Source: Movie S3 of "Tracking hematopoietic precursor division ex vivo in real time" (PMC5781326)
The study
The authors sort GFP-positive blood precursors (LSK cells) from the bone marrow of Evi1-GFP reporter mice, culture them in glass-bottomed dishes, and follow them by time-lapse microscopy to ask how internal and external signals affect their divisions.

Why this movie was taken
It is one of the example movies of the basic tracking method. GFP is knocked in at the Evi1 locus, and its brightness is used as a readout of stem cell activity; the authors measure it in mother and daughter cells. The movie is a single greyscale panel that appears to be the GFP channel, so brighter means more GFP. Wide-field imaging, 40x objective, 37 °C and 5% CO2, one image every 10 min for 24 h (144 frames). There is no printed clock or scale bar. The cells are probably from otherwise wild-type mice in the base cytokine medium, but this is not stated for this movie.

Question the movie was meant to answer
Do GFP-positive cells divide in culture, and if so, how does the GFP brightness of each daughter compare with its sister and with the mother?

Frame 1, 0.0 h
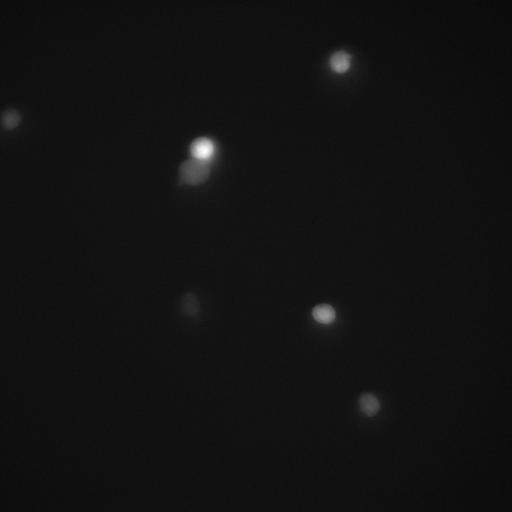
These are blood precursors (LSK cells) from mouse bone marrow, a mix of a few stem cells and many multipotent progenitors, now cut off from their niche and dependent on the medium for survival and division signals. Evi1 is a transcription factor that, from other work, sustains stem cell self-renewal and is most active in the most primitive cells. GFP made from its locus reports that activity with a lag, because GFP is usually long-lived. At division, daughters inherit the mother's GFP; later differences between them would reflect new synthesis, dilution by growth and degradation. The experiment asks whether these cells divide, and whether sisters start equal and stay so.

The population already differs in Evi1 reporter level: of seven visible cells, one is very bright, several are intermediate and one is barely detectable, although focus and cell thickness also affect brightness. Most are compact and rounded, as expected of non-adherent precursors, and none shows a cleavage furrow. The brightest cell touches a larger, dimmer one with a small protrusion at its edge. Their unequal size and GFP could suggest an asymmetric sister pair, but chance contact is equally possible, since any earlier division was not filmed.

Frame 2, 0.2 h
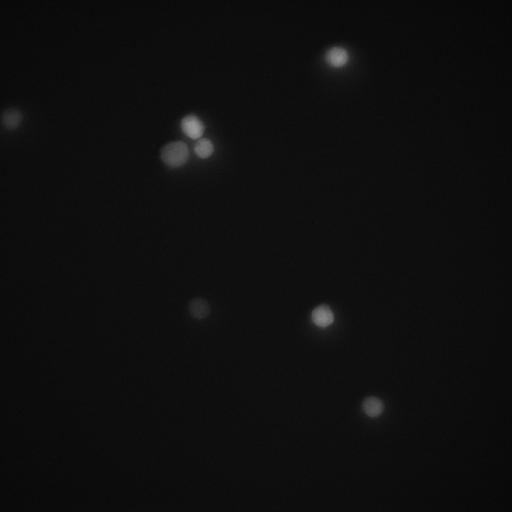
A stacked pair of precursors has probably come apart, rather than a cell dividing. Where one very bright cell touched the large dim cell, three separate round cells now sit together. Two cells lying one above the other add their GFP in a wide-field image, which would explain why both separated cells are clearly dimmer than the original while the isolated cells have changed little. Division fits less well: the two cells together look larger than one mother could supply, and no furrow or midbody is seen. A rapid division between frames, or newborn sisters stacked vertically before filming, cannot be excluded, so their unequal size and GFP should not yet be read as asymmetric inheritance.

The earlier count of seven cells was therefore probably eight, and the exceptional Evi1 reporter level an overlap. The large cell has shifted and lost its small protrusion, consistent with loosely attached, possibly motile precursors.

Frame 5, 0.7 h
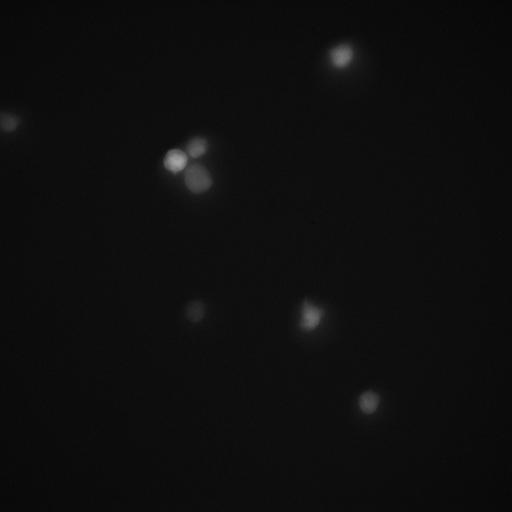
The precursors are actively changing shape while shifting to and fro, rather than dividing: all eight remain single, with no furrow. One bright isolated cell, round at first, drew out a point on one side, then shifted back the other way and became angular with new points on other sides. Such short-lived protrusions, which the GFP fills, are probably driven by actin as the cell probes the dish. They bring no net travel so far, so an attached cell moving about its anchorage fits as well as crawling. Early blebbing from stress is possible, but the cell keeps its GFP and shows no fragmentation.

The three clustered cells swapped positions while staying neighbours, and the bright and small ones briefly overlapped. This shows that cells here can ride over one another, which supports the stacking explanation for the earlier very bright cell. Weak adhesion or chance crowding could keep them together; kinship remains unproven. The small clustered cell looks dimmer and blurrier, so focus explains this better than a fall in Evi1 activity, which long-lived GFP would hardly report within 30 minutes.

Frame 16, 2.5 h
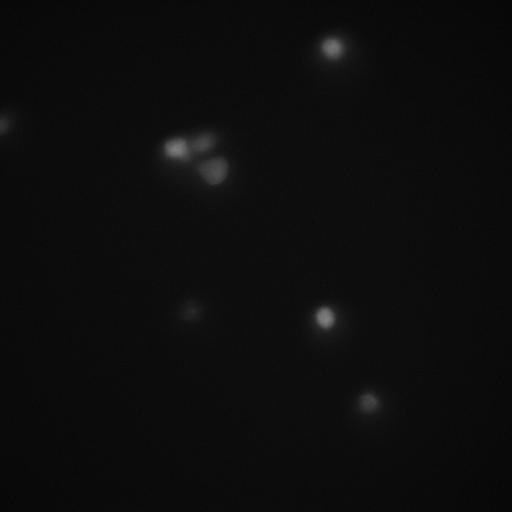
The precursors keep remodelling their shape without dividing: the same eight remain, none split by a furrow. The isolated bright cell withdrew its points, briefly became angular again, then rounded up. This could precede mitosis, but it was round before too, so a pause between protrusions is likelier. Its brighter look fits the same GFP packed into a thicker, more compact cell. Another precursor stretched out and rounded again, so elongation alone does not signal cytokinesis here.

The three clustered cells kept rearranging yet stayed neighbours for nearly two hours, the bright one repeatedly extending lobes and the large one now tapering toward the others. Such persistence favours weak adhesion or mutual crawling over chance crowding, but does not prove kinship.

A faint cell, or possibly two, appeared briefly and left. If it was one, it moved many cell diameters in ten minutes, probably carried by fluid. Evi1 reporter ranking is broadly unchanged; the dimmest cells' blur limits any finer reading.

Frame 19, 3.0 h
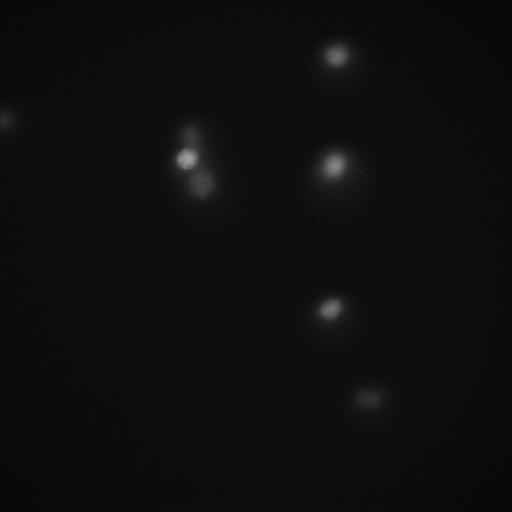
The field gains a bright cell without a division. It appears above the cluster at 2.9 h, while all three clustered cells are still present. By 3.0 h that position is empty and a similarly bright round cell sits about six cell diameters away, among the isolated ones. If this is one cell, it moved about 5 µm/min, assuming a diameter near 8–10 µm. Loose cells drifting with the medium would explain this while more anchored neighbours barely move; fast amoeboid crawling, or two separate visitors, remains possible.

The faintest precursor disappears from its place between 2.7 and 2.9 h. It had kept its position since the start, then lost nearly all its GFP within one ten-minute interval. A cell rising out of focus would spread its light rather than lose it, so rupture and leakage of GFP fit best. In companion movies of these cells, others lose their GFP as abruptly in place, leaving only a faint residue. Being swept away cannot be excluded; silencing Evi1 would not clear long-lived GFP this fast.

The cluster rearranged from a triangle into a chain, with the bright cell now compact between its partners, so contact persists as neighbours change. The isolated bright cell that had rounded is oval again without dividing, which supports a pause between protrusions rather than mitotic entry.

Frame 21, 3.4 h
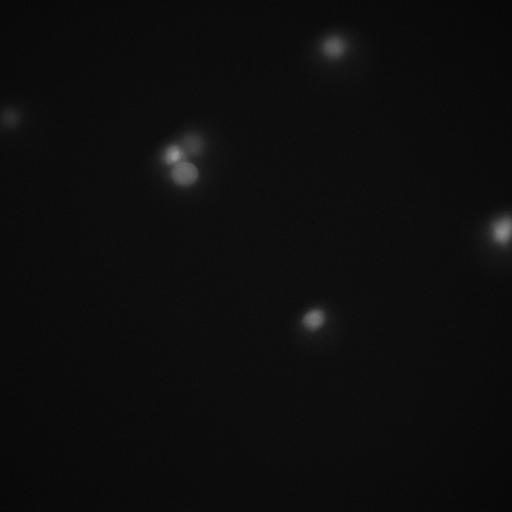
The precursors are changing place and shape, with no division. The bright visitor stayed almost still among the isolated cells until 3.2 h, then a similarly bright cell appeared about seven diameters away, half out of view. If it is the same cell, it made a second jump at roughly 6 µm/min. The dim blurred precursor had jumped about five diameters one frame earlier and is now gone, most likely having left the field. The two cells did not jump together, but all three jumps since 2.9 h point the same way, within about ten degrees. A shared direction fits cells that let go at different times and are carried by one slow drift of the medium, pausing when they stick. Stop-and-go crawling would more likely scatter their headings.

In the cluster, the large cell pulled in its irregular taper and became a smooth disc beside its partners. Loss of protrusions, or the start of mitotic rounding, is possible, but its sharper edge and brighter GFP coincide with the bright partner blurring, so the cells have probably shifted in height. Evi1 activity need not have changed.

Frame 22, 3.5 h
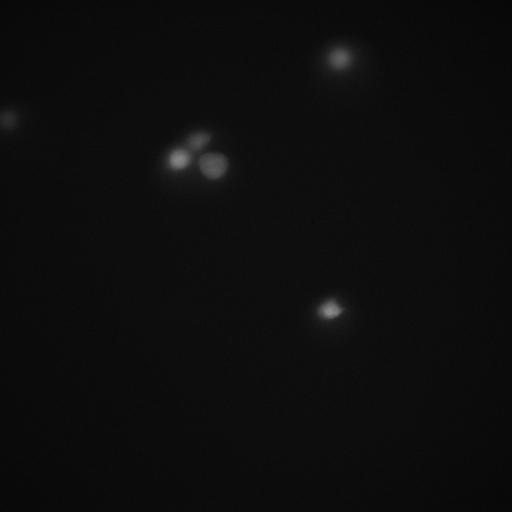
The precursors are still moving and reshaping individually, with no division. The isolated bright cell shifted nearly one cell diameter and changed from a smooth oval to an angular body with two small points, one on its advancing side. It has made similar shifts throughout yet remains close to where it began, so it is probably working its actin-driven edge around a fixed attachment rather than crawling away. The new points again argue against its earlier rounding being mitotic.

In the cluster, the large cell moved about one diameter around its bright partner, opening a gap between them. Contact here is therefore readily broken, which fits weak adhesion and favours neither kinship nor chance. Its outline has also flattened on one side, so mitotic rounding is less likely. The small dim cell is now sharper and elongated, which supports focus as the cause of its earlier blur.

Attached neighbours moved in different directions by different amounts, so their small shifts are their own, unlike the jumps of loose cells. The bright visitor has gone from view, most likely having crossed the field's edge.

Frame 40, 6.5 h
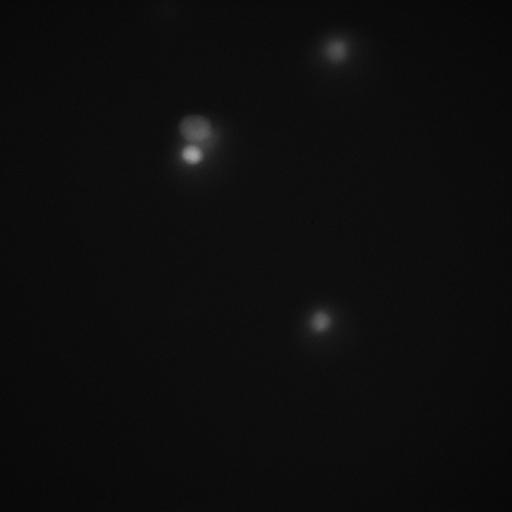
The clustered precursors are exchanging partners and climbing over one another, but still not dividing. At 4.5 h they had piled into a two-lobed bright mass resembling cytokinesis. Ten minutes later it had resolved into three cells, the number that entered, with the same total GFP, so overlap explains it. The large cell then lay on the far side of the bright one, and it now touches it again while the small cell is only a blur beside them. The gap at 3.5 h was therefore temporary, and reunion after six hours makes weak adhesion or mutual crawling likelier than chance, with kinship still unproven.

At 6.0 h the cluster was blurred while the isolated lower cell was sharp; now the reverse holds. Cells are probably changing height independently, so these brightness swings need not mean changing Evi1 activity.

The dim cell at the field's edge held its place until 4.7 h and was gone by 4.9 h. Abrupt loss in place suggests rupture, like the faintest cell earlier, though so close to the edge it may simply have left. The lack of division is unsurprising: in other work, isolated mouse stem cells took on average 45 h to divide first, and some multipotent progenitors up to 20 h less (PMC5548907).

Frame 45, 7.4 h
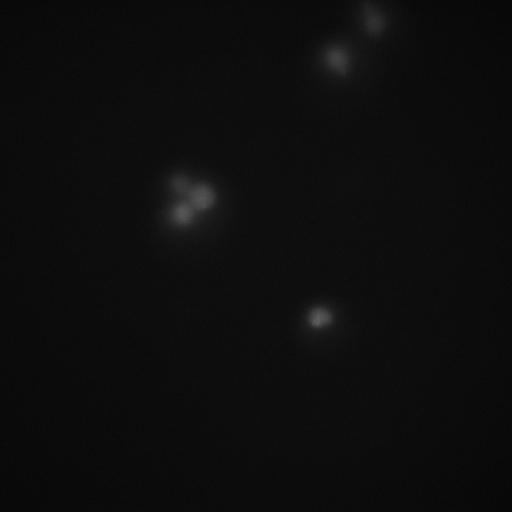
The three clustered precursors are now travelling together, with no division. After 7.0 h the trio shifted nearly two large-cell diameters in about 20 minutes, while both isolated cells moved far less. Moving as a unit strengthens the case for adhesion over chance contact. One crawling cell may be towing its partners, or a poorly anchored clump may be drifting. Inside it, the small cell passed from one side of the large cell to the other, overlapping it at 7.2 h, so the bonds are probably weak enough to slip.

A dim, blurred, irregular cell appeared at the field's edge near the upper isolated cell. That cell keeps its size and GFP, so entry from outside is likelier than division. The lower isolated cell has a notch, but remains one body of unchanged size.

The bright clustered cell dimmed as it blurred, mostly within ten minutes, too fast for Evi1 reporter loss.

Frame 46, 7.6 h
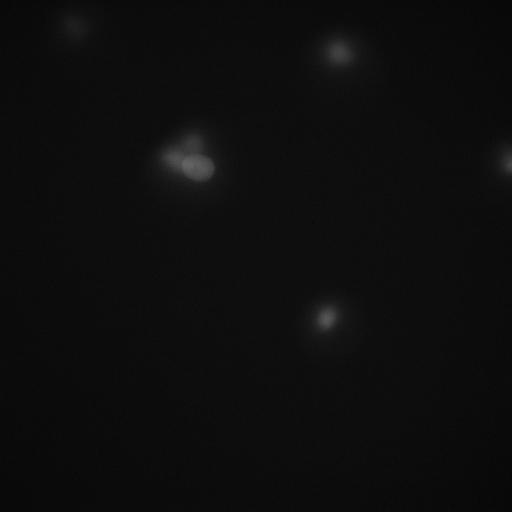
The trio swings back toward the place it left and turns as a unit, without dividing. In about ten minutes its centre moved roughly one and a half large-cell diameters, almost undoing the earlier excursion and ending within a diameter of where it sat at 7.0 h, while the isolated cells barely shifted. This return argues against one cell towing the others away or a free clump drifting. An anchored clump that is pushed aside and recoils on a tether fits better. If the brighter and dimmer blurred partners are the earlier bright and small cells, all three rotated the same way and kept their order, which suggests bonds holding over this step.

The large cell is now a sharp oval while its partners blur, so it probably lies at a different height and may be flattening against the glass. Elongation could also precede cytokinesis, but it has no furrow.

The lower isolated cell lost its notch and remains single, so the notch was not a division furrow.

The irregular visitor has gone; a brighter cell, half out of view, and a faint distant blur have appeared. Either could be that visitor displaced or a new arrival, so neither counts as a daughter.

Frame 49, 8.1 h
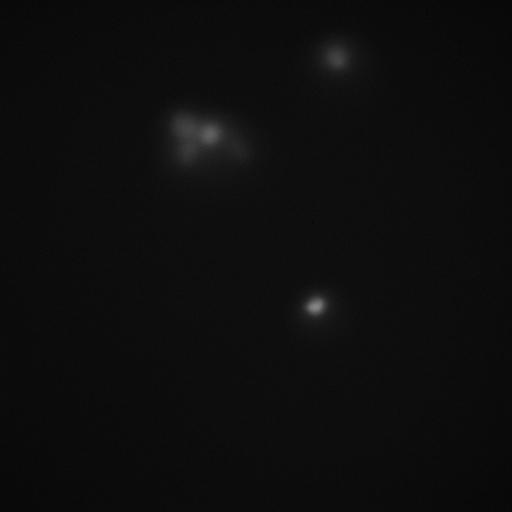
The cluster has probably recruited a fourth precursor rather than produced one by division. At 7.7 h all three members were still present when a faint, separate cell appeared just beyond them; the distant faint cell seen ten minutes earlier had gone. If they are the same cell, it travelled about four large-cell diameters, by drift or fast crawling. By 7.9 h two dim cells flanked the bright one, with the large cell beside them. The large cell stayed nearly the same size and no furrow appeared, though the two dim cells can no longer be told apart.

The bright member looked squeezed against the large one at 7.7 h, then rounded up as the two exchanged places. Contacts therefore slip, so the earlier unified rotation did not reflect fixed bonds. All four then blurred together, probably by changing height, so their dimming need not mean less Evi1 activity.

The lower isolated cell crawled less than a diameter, briefly showed a small point, then became compact and brighter, still single.

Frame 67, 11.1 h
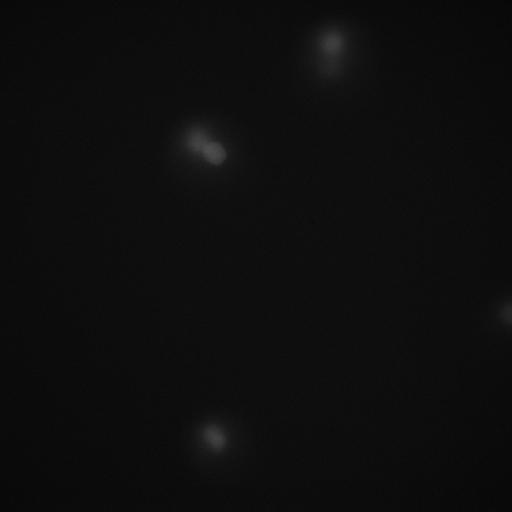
The large clustered precursor has most likely divided, at about 9.9 h. Through 9.7 h the cluster held the bright, the small and the large cell. At 9.9 h a smaller, slightly two-lobed body took the large cell's place, and at 10.1 h there were four cells. Two were sharp, round and alike, about 0.8 of the large cell's diameter, as expected when one volume splits in two, and no large cell was seen again. The cluster's total GFP stayed within about 5%, whereas the faint visitor of 7.7 h had raised it by about 14% and taken it away again by 8.4 h, so another arrival fits poorly. No furrow was resolved, and a rearrangement hidden by blur cannot be wholly excluded.

The likely sisters have the same size and, in the one frame where both are sharp, nearly equal GFP. This suggests an even share of the mother's reporter, but says nothing yet about later Evi1 activity. Two dim cells then left, by 10.7 and 11.1 h, leaving the bright cell with one partner whose size suggests a daughter.

The lower isolated cell came loose at 9.7 h, reached the field's edge by 9.9 h and left. Other cells later crossed in the same general direction, as drift would carry them; one dim cell had reached the upper isolated cell by 8.7 h, adding GFP, so it arrived rather than being born there.

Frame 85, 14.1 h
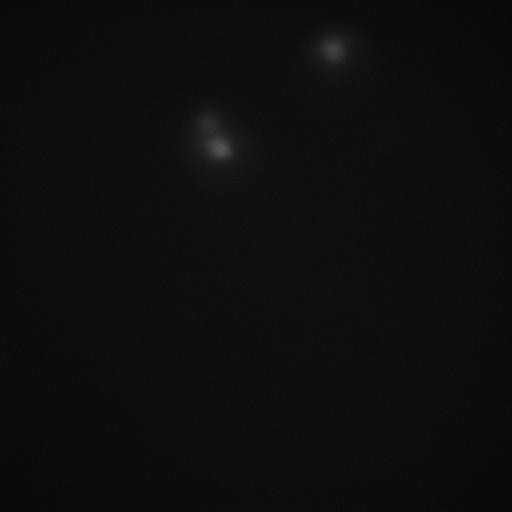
The remaining clustered precursors are circling and climbing over each other, and their separation at the end is not a division. Two cells stayed in contact while the line joining them turned and their focus changed. At 12.8 h they nearly coincided, and at 13.6 h they appeared as one round, much brighter body about the size of a single cell. Two cells are visible ten minutes before and after, and their total GFP hardly changed, so one briefly lay on the other. The isolated cell did not brighten. The pair's unequal GFP is therefore not evidence of unequal inheritance: the bright cell was already bright at the start, while its partner is probably a daughter of the large cell, or the original small cell.

The upper cell's dim neighbour moved to its other side, had separated by 12.3 h and stayed about two diameters away until 13.4 h, then was gone ten minutes later, by drift or death. Their weak contact supports chance adhesion over kinship. A bright visitor entered at 13.1 h, crossed the field and was gone by 13.6 h, elongating on the way; it travelled in the same general direction as earlier loose cells, so drift fits, and no second cell separated from it. The two distant cells had gone by 11.4 h, so lost lineages, as well as slow cycling, limit the divisions this field can reveal.

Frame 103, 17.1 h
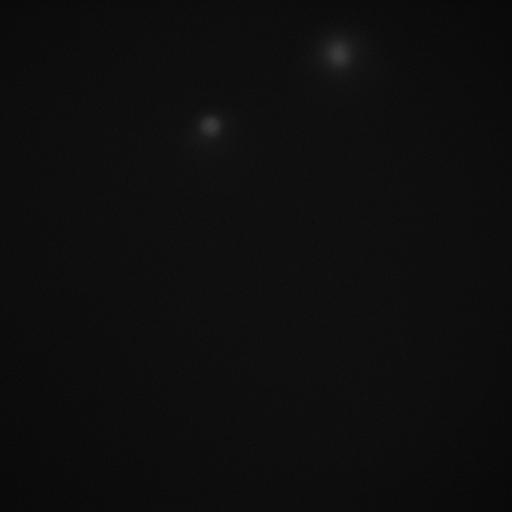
The last cluster has come apart by losing its brighter member, probably to death, and again without a division. The pair merged into one bright, compact body at 15.1 h, then reappeared ten minutes later as a dim cell touching a brighter one, with the same total GFP. Repeated merging and separating makes climbing and stacking the cause here, as at 13.6 h. The brighter cell briefly put out a lobe at 14.4 h and looked uneven later, which fits a shape change.

Between 16.1 and 16.3 h the brighter partner vanished, taking about three quarters of the pair's GFP with it. It had been bound here for hours, yet no displaced cell is seen, and a faint haze remains where it lay. Rupture with leakage of its GFP fits best, because cells in companion movies lose their signal as abruptly and leave a faint ghost. Detachment and drift out of view within ten minutes is still possible. The survivor sharpened and brightened by 17.1 h, so refocusing explains this better than rising Evi1 activity.

The isolated cell remains single, so only two precursors are left in view to follow.

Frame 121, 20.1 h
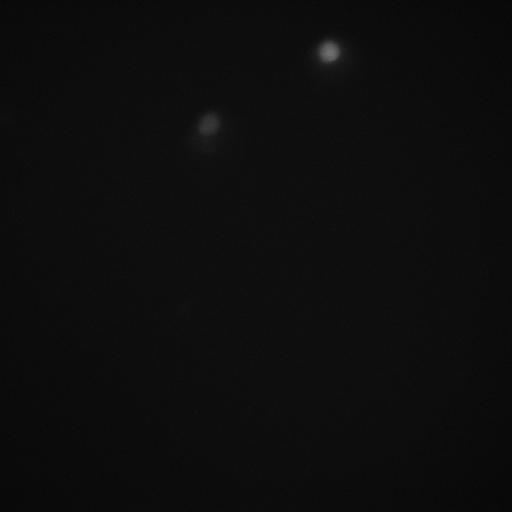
Both remaining precursors stay alive, single and nearly in place, and neither has visibly divided in this stretch. Both sharpened together at 17.3 h, so the focal plane moved onto them; Evi1 was not switched on, because new GFP could not build up that fast. With both in focus and similar in size, one stays clearly brighter than the other, so these two do differ in GFP content. The dimmer one may be a daughter of the 9.9 h division, but its sister is not identified, so this says nothing about inheritance.

The new focus also reveals tiny faint spots exactly where the faintest precursor and the dim edge cell had vanished. They resemble the residues that dead cells leave on the glass, and support death of both.

The dimmer cell has a faint, irregular patch alongside it, which lies where its bright partner was lost and holds only a few per cent of that cell's GFP. It is therefore most likely the partner's ghost rather than a sister. The cell drew out a point toward it at 18.1 h, rounded up, then formed a small lobe on that side at 19.6 h, so it is probably stuck to the remains; a trailing uropod is less likely to explain a patch that stays put.

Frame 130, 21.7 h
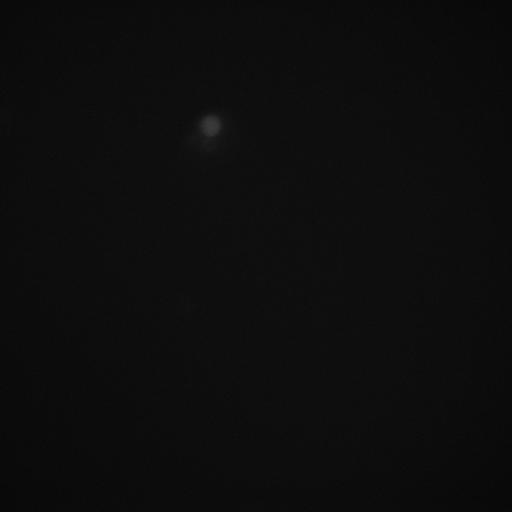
The brighter precursor abandons its long rest and is carried off, still probably one cell. Round and bright at 20.1 h, it was oval and dimmer by 20.5 h. About ten minutes later a two-lobed body lay four to five diameters away, and by 20.8 h it was gone. The body holds about the same GFP as before, so it is probably this cell, and it moved the same general way as the other loose cells, as drift would carry it.

The lobes do not look like sisters. The smaller one carries only about an eighth of the GFP, the main body is almost as wide as the whole cell had been, and the small lobe trails. Precursors in a companion movie push out similar lobes and pull them back without dividing. A uropod or bleb, perhaps drawn out as the cell tore from its anchor, therefore fits better than cytokinesis, though its exit leaves this untested. A small faint spot seen only at 20.8 h could be a fragment or a visitor.

The dimmer precursor stays anchored and single, alternating between oval and round with the faint patch still alongside. It is now the only cell clearly left to follow.

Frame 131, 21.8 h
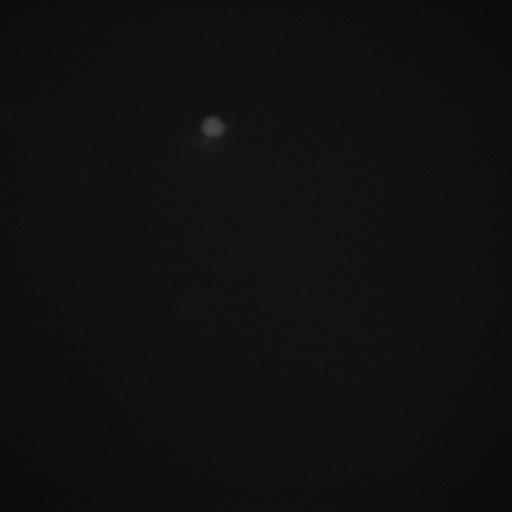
The last clearly visible precursor is alive and still remodelling its edge, with no sign of division. Within about ten minutes it went from round to slightly broader, with a blunt point on one side, and its centre shifted by only about a tenth of a diameter. There is no furrow or second lobe, so this is probably another small actin-driven protrusion in an anchored cell.

The new point faces roughly away from the faint patch, which hardly moved. A patch that stays put while the cell changes shape fits the remains of its lost partner better than a part of the cell itself, although a uropod gripping the glass would also stay still.

The cell is brighter and its edge sharper, but the background also rose, so focus and exposure explain this better than new GFP from the Evi1 locus, which could not build up this fast. No sister is available here for comparing reporter levels.

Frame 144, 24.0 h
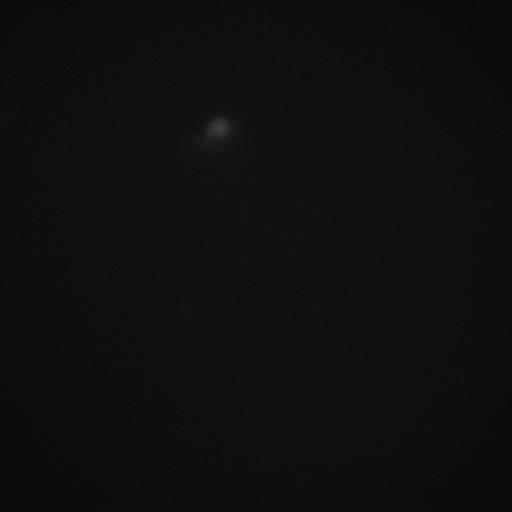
The last clearly visible precursor ends the day alive and single, still pulling against something at its edge rather than dividing. It shifted about a third of a diameter away from the faint patch by 22.8 h, when a thin stalk seemed to join them. By 23.3 h it was back, with a small lobe on that side, and at 24.0 h it was displaced again with a short tail. This repeated stretch and recoil suggests a tether. The patch itself has kept its place and brightness, so the cell is probably bound by a membrane strand to its dead partner's remains or to the glass beneath them. The lobe was too small and short-lived to count as a daughter.

The cell dimmed and blurred mostly by 22.2 h, so focus explains this better than Evi1 reporter loss; its total GFP has fallen by only about a seventh since 17.3 h.

This field therefore ends with one probable division in 24 h, that of the large clustered cell near 9.9 h, and no sister pair that could be followed for long. Slow entry into the first cycle is probable, but several cells died or left view, so further divisions may have gone unseen.

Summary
Blood precursors removed from the marrow depend on the medium for survival and division signals, while GFP from the Evi1 locus reports, with a lag, a program linked to self-renewal. About eight cells began with unequal GFP, although focus, thickness and stacking also shaped their brightness. Attached cells pushed out and withdrew short-lived points, probably driven by actin, but stayed within about a diameter of the same spots for hours. Three cells stayed near one another, swapping places and stacking; as a group they swung out and back at 7.0–7.6 h, as a tethered clump would. Loose cells crossed the field in jumps that all pointed in roughly the same direction, so drift in the medium probably carried them. A faint cell joined the cluster at 7.7 h and left by 8.4 h. Near 9.9 h the large cluster member most likely divided. Two dim cells left by 11.1 h, and the remaining pair circled until the brighter one vanished between 16.1 and 16.3 h. That cell and two dim ones (lost at 2.7–2.9 h and 4.7–4.9 h) disappeared abruptly and left faint residues in place, so they probably died. The upper isolated cell left at about 20.7 h. One precursor, still holding GFP and changing shape, remained at 24.0 h.

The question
Yes, probably, for division, with one likely case in 24 h. Between 9.7 and 10.1 h the cluster went from three cells to four with its total GFP unchanged within about 5%, and the large cell was replaced by two round cells about 0.8 of its diameter. Clear divisions in the companion movies also give two rounder, smaller sisters that share the mother's GFP. In the one frame where both are sharp, the likely sisters here are equal in size and nearly equal in brightness, so the reporter seems to have been shared evenly, each inheriting about half. Blur and departures prevent following them, so the movie cannot say whether they later diverge. Other apparent splits were not divisions: the very bright body at 0.0 h, the pile at 4.5 h and the merged bodies at 13.6 and 15.1 h were stacked cells whose GFP added together, and the unequal two-lobed body at about 20.7 h fits a cell with a uropod or bleb. In other work mouse stem cells took on average 45 h to divide first, and some multipotent progenitors up to 20 h less (PMC5548907), so few divisions in one day are unsurprising.

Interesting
1. The cell that probably divided was the largest in the cluster and less intense than its bright neighbour, which did not visibly divide before it was lost. Perhaps cells further into the cycle are larger and have lower Evi1 activity, but one case is weak evidence. A cell-cycle reporter alongside Evi1-GFP, over many cells, would test this.

2. The cluster stayed around one place for 16 h and returned after each excursion, while loose cells moved five to eight diameters in ten minutes in roughly one direction. Adhesion, rather than crawling, may decide which cells remain to be followed; I am fairly confident of the shared direction, less so of its cause. Passive beads and imaging every 10–30 s would measure the drift, and blocking integrins would test the anchor.

3. The last cell repeatedly shifted from and returned toward a faint patch at 22.8–24.0 h. The patch lies where its bright partner vanished and holds only a few per cent of that cell's GFP, so it is probably a corpse to which the survivor is tethered; my confidence is moderate. A death dye and a membrane label would separate this from a uropod.

